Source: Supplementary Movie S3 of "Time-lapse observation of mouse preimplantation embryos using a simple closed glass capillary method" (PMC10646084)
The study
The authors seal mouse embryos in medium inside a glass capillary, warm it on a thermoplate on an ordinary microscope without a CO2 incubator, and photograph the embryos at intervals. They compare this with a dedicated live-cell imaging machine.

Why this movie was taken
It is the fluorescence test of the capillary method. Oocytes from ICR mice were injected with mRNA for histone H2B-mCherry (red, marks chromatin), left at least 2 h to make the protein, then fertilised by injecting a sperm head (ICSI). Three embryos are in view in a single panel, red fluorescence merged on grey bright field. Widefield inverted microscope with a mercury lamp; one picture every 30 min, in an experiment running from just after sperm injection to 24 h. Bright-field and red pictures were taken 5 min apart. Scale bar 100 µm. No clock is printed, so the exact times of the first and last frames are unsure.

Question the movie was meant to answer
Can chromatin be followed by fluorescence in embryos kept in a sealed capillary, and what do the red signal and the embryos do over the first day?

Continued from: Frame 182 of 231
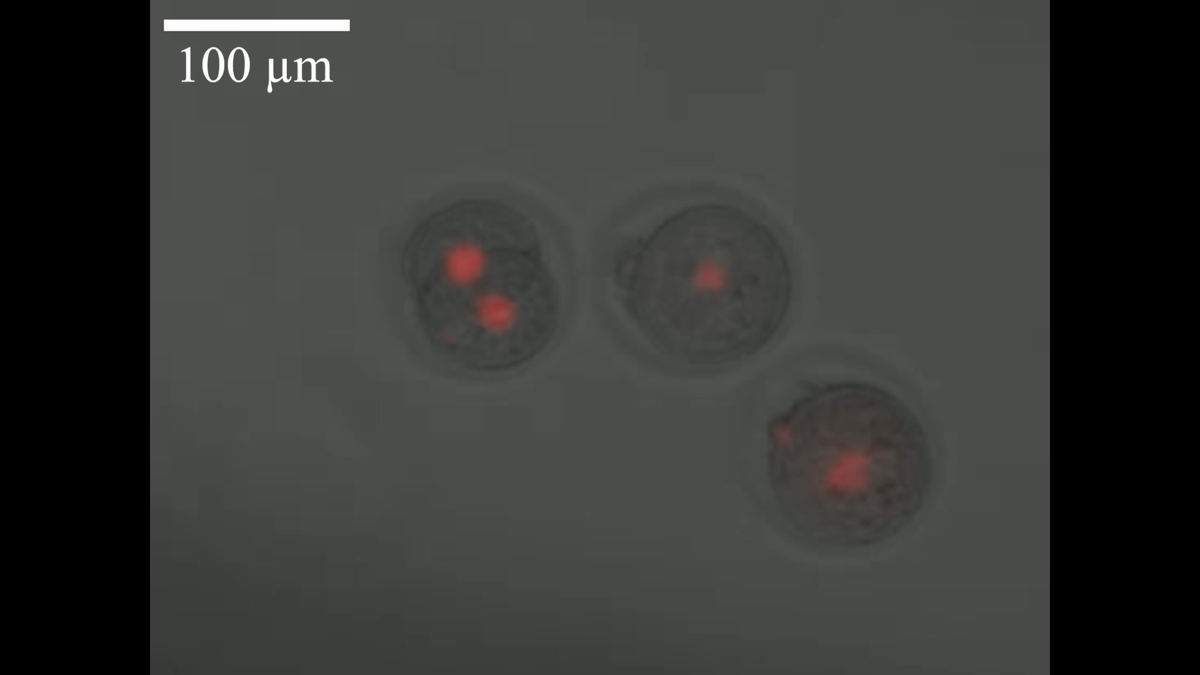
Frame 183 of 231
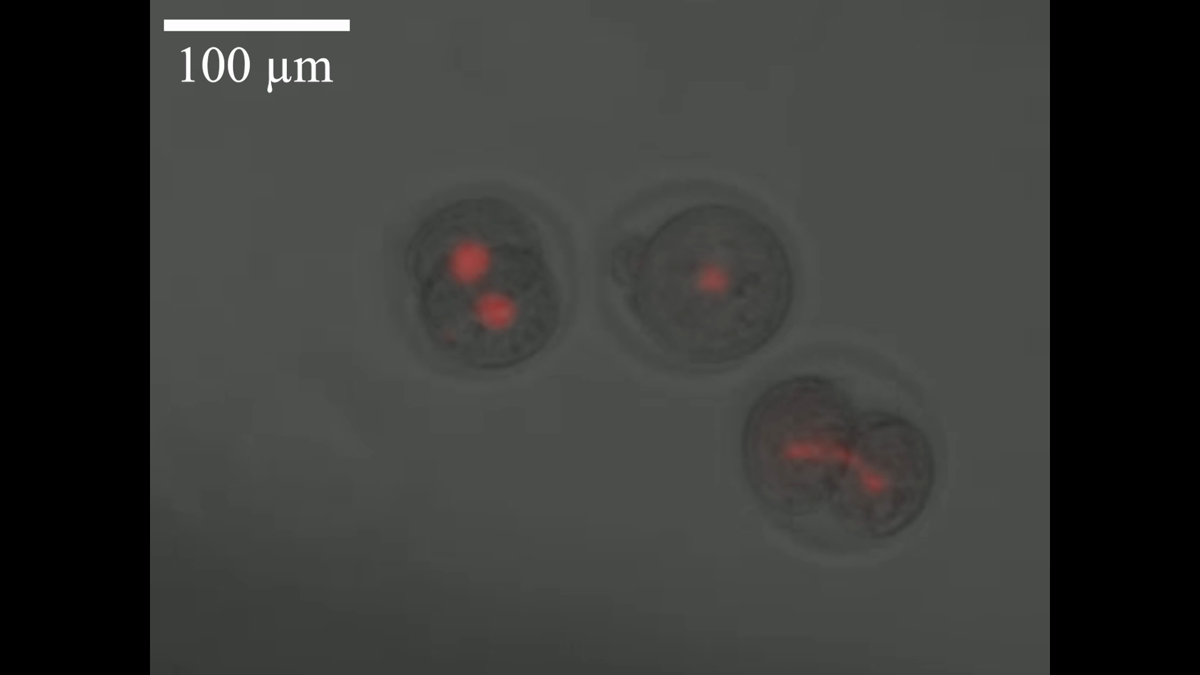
The lower zygote has left its prolonged first mitosis and is cleaving, but its chromatin has not separated cleanly. Within one picture step, about 30 minutes, a deep furrow has split the cell into two somewhat unequal lobes, while H2B-mCherry forms a continuous band about 55 µm long that crosses the furrow. This looks like a chromatin bridge or a string of lagging chromosomes, unlike the two compact sets the left embryo made. The earlier broadening was therefore probably a disordered spindle or the start of anaphase.

Bridges can arise from unreplicated or entangled DNA, fused broken chromosomes or faulty spindle attachment. Sperm DNA damage, light exposure or excess tagged histone could contribute, but the movie cannot say which. The separate polar-body signal is no longer visible and may overlap one end of the band. Trapped chromatin could block final abscission or leave micronuclei.

The middle zygote keeps its compact mitotic mass, and the left embryo's two nuclei remain in interphase.

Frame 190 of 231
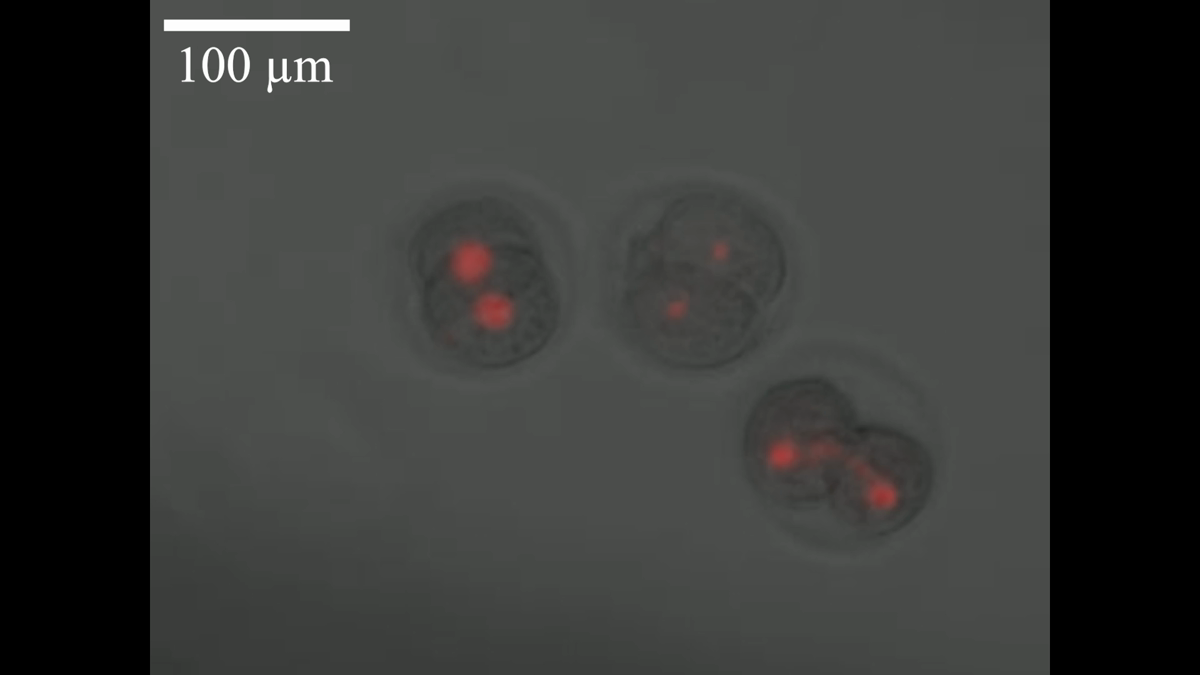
The middle zygote has completed chromosome separation and become a two-cell embryo within one picture step, about 30 minutes, the last of the three to divide. Its single mitotic mass is now two compact H2B-mCherry sets about 39 µm apart, one in each blastomere, with a clear cell boundary and no visible chromatin between them. With a picture every 30 minutes, its mitosis took about two hours, close to other mouse zygotes and about an hour less than the lower embryo's. The sets are still small and dim, so the nuclei have probably not yet expanded or resumed much import.

In the lower embryo, most chromatin has now gathered into two rounder, brighter masses about 58 µm apart, probably nuclei re-forming and taking histone back up as the cytoplasmic haze fades. A fainter, beaded trail still runs between them through the furrow, which supports lagging chromosomes or a stretched bridge. Whether it remains continuous, or will form micronuclei, cannot be resolved. The left embryo's nuclei are essentially unchanged in interphase.

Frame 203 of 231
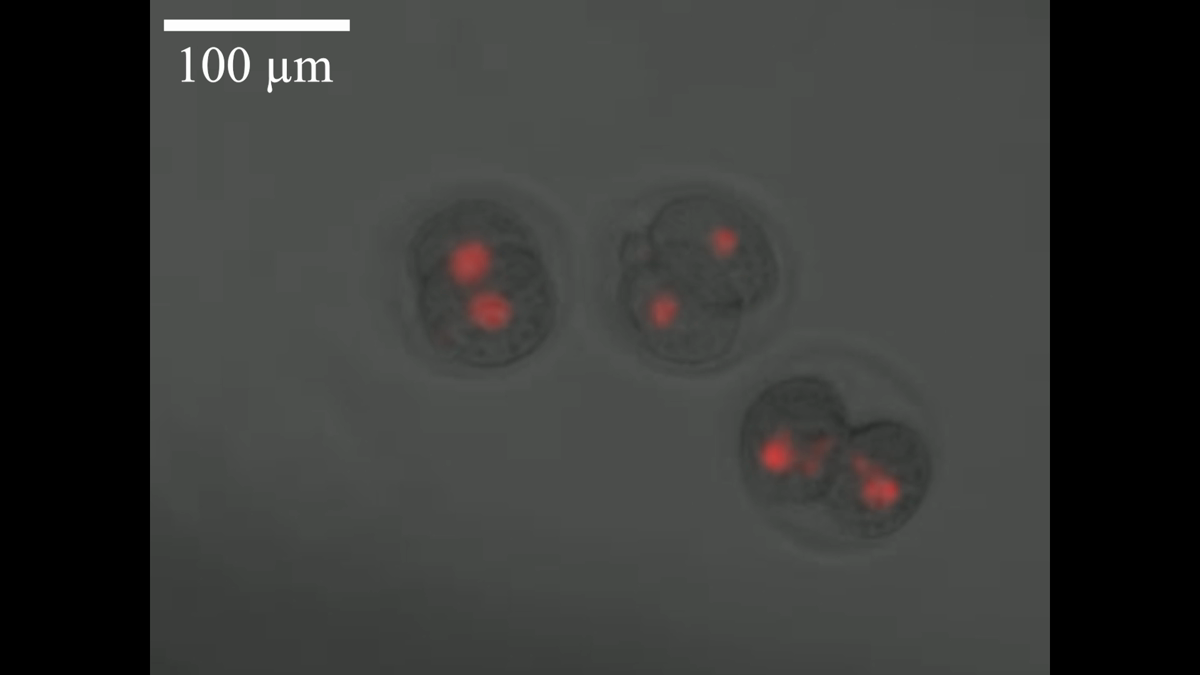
The middle embryo is now rebuilding its nuclei, repeating what the left embryo did after division. Its two H2B-mCherry sets enlarge and brighten over about two picture steps, as expected when sealed envelopes resume histone import and chromatin decondenses. The nuclei have moved from about 39 to 50 µm apart while the blastomeres shifted against each other, with the polar body now clearer beside their cleft.

In the lower embryo, the chromatin trail no longer visibly crosses the cleavage plane. A gap has opened there, leaving fainter pieces in each blastomere, while the main masses brighten and the cytoplasm clears. The bridge may have broken or been cut during abscission, or lagging chromosomes may have sorted to either side, although a strand too thin for widefield could persist. One nucleus looks lobed, and the stray pieces will probably become micronuclei, so both blastomeres may carry abnormal chromosome content. Cleavage therefore went ahead despite faulty segregation.

The left embryo remains in interphase.

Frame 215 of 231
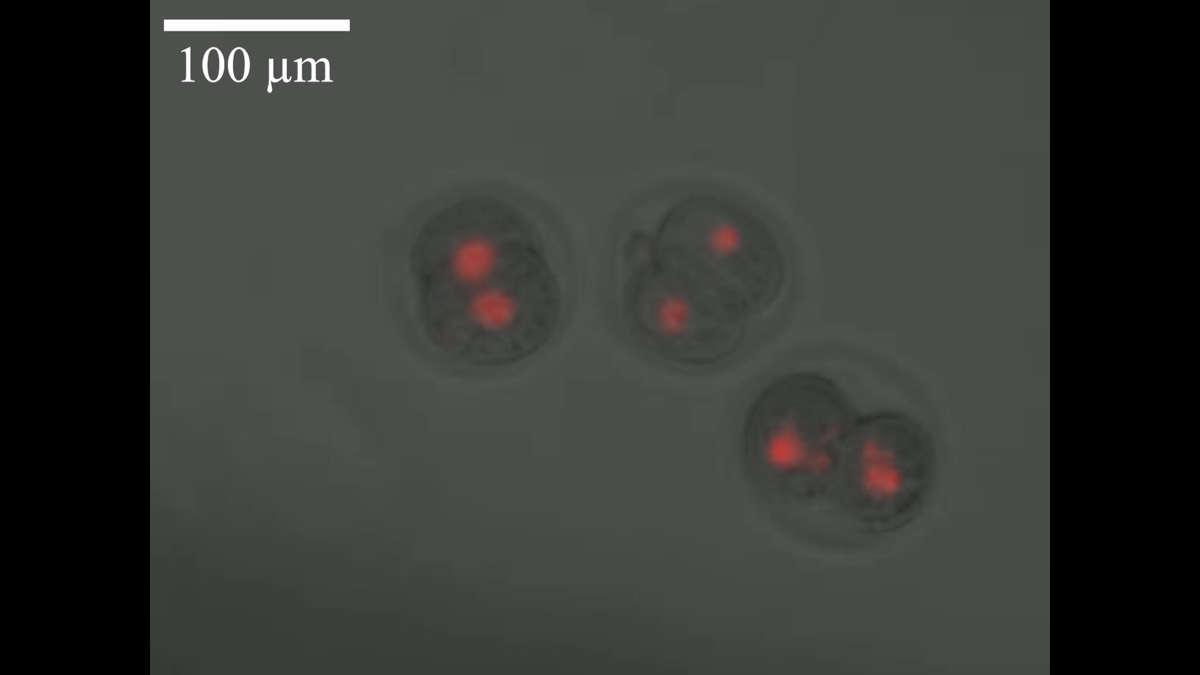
All three embryos are now in two-cell interphase, and the lower one is keeping its missegregated chromatin outside its main nuclei. In its larger blastomere, small H2B-mCherry pieces remain beside the cleft, separate from the bright nucleus. In the smaller blastomere, an irregular cluster abuts the nucleus without merging into one round body. With a picture every 30 minutes this interval is an hour, and two and a half hours have passed since the embryo cleaved, so chromatin still apart has probably gained its own envelopes as micronuclei. The piece nearest the cleft has faded to about half, while the other has held its brightness, so poor histone import is not general and focus or rotation could dim the first. No strand visibly crosses the cleft, which supports bridge resolution. In other embryos micronuclei can persist through later divisions or fuse with the main nucleus [PMC10875028], and mouse embryos that formed them at first mitosis were aneuploid at the two-cell stage [PMC6972754].

The middle embryo's nuclei have become rounder and more even while staying about 50 µm apart, consistent with continuing nuclear re-formation. The left embryo's nuclei are essentially unchanged, and no blastomere shows a second mitosis.

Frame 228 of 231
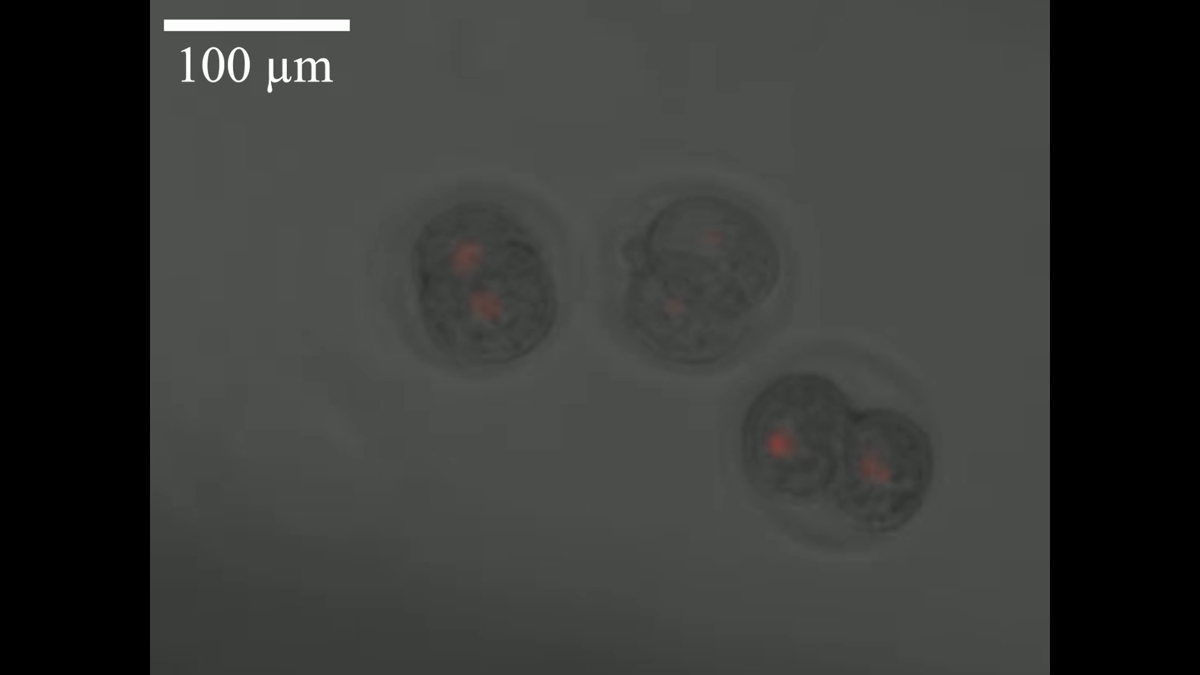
The three embryos remain two-cell and in interphase, and the sudden loss of H2B-mCherry is probably not a change in their chromatin. All six main nuclei dim together in a single picture step, after staying nearly constant. Envelope breakdown would have spread histone into the cytoplasm, as it did at first mitosis, and these embryos kept separate timings; here no haze appears. The dim nuclei keep their shapes but all sit about 3–4 µm off in much the same direction, while the cell outlines have not moved, which points to the fluorescence picture rather than to the cells. The fainter nuclei also lose the larger share, about 85% in the middle embryo against roughly half in the brightest nucleus. Nucleosomal H2B is normally long-lived, so degradation this abrupt and synchronous is unlikely, and bleaching should build up over many exposures. Weaker excitation or exposure, a focus shift or a changed display threshold fits better.

The blastomeres keep smooth, intact outlines, with no sign of lysis or a second cleavage. In the lower embryo, the stray pieces near the cleft were still faintly visible before the drop, so their disappearance now does not show that the probable micronuclei rejoined a nucleus or were lost.

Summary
A fertilised mouse egg runs its first cell cycle on maternal stores: two parental genomes form pronuclei, replicate, condense and share the first division. H2B-mCherry loads into nuclei and marks this chromatin. The movie holds about 37 separate pictures, so at one every 30 min it covers about 18 h; times below count from its first image. If it ends at 24 h after sperm injection, it starts at about 6 h, which would fit the pronuclei already present.

For about 10 h all three zygotes kept two separate pronuclei, which enlarged and gained signal, the dimmer, probably maternal, one proportionately more. The left zygote entered mitosis first, at about 10 h, reaching anaphase by 11.5 h and cleaving by 12 h. The lower zygote's pronuclei broke down at about 11.5 h, but it cleaved only at 14.5 h, with chromatin strung through its furrow. The middle zygote began envelope breakdown at about 13 h and had divided cleanly by 15 h. Nuclei then re-formed and took histone back up. By about 17 h all were two-cell embryos in interphase, the lower one holding stray chromatin. The shared dimming in the last picture was probably optical.

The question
Yes for following chromatin, and only partly for what the capillary does to embryos. H2B-mCherry tracked pronuclei (frames 1–121), envelope breakdown (146, 165) and anaphase (146), a gathered mitotic mass (153, 165, 182), a lagging or bridged division (183, 190) and rebuilt nuclei (165, 203, 215). All three embryos cleaved in the sealed capillary without lysis. Widefield pictures every 30 min cannot resolve single chromosomes, S phase or the cause of missegregation. The synchronous dimming (228) and possible focus shifts also make brightness unreliable as a measure. Three embryos, with no control in view and no later development, cannot show that the method is harmless. The study's bright-field movie shows capillary embryos going from one cell to blastocysts beside embryos in the dedicated machine, but shows no fluorescence, so it does not test light or mRNA effects.

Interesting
The lower embryo spent about 3 h in mitosis, against about 2 h for the other two and 1.6–1.9 h from breakdown to anaphase in other mouse zygotes [PMC5575289], then trailed chromatin that stayed outside its main nuclei. Faint H2B-mCherry patches beside its mitotic mass hint at uncongressed chromosomes. It also had the brightest large pronucleus and a much smaller partner. Sperm DNA damage, incomplete replication, spindle error or excess tagged histone could explain this; oxidative damage is known to delay mouse zygotes in prometaphase or metaphase [PMC5632912]. I am fairly sure of missegregation, unsure of cause. Confocal imaging with kinetochore, lamin and γH2AX labels, across mRNA doses and with an unilluminated group, would help.

Nuclear signal fell by roughly 40–55% and spread into the cytoplasm at breakdown in all three embryos, and the haze cleared as nuclei re-formed. Much tagged H2B was therefore probably unbound, so brightness overstates chromatin content. I am fairly confident; photobleaching recovery and lower mRNA doses would test it.

The dimmer pronucleus's peak signal rose two- to fourfold from the first image to mitosis, the brighter one's by less than twofold. This could reflect delayed import or histone incorporation during replication; focus is an alternative, so confidence is low. Z-stacks with a replication marker, and with replication blocked, could separate these.

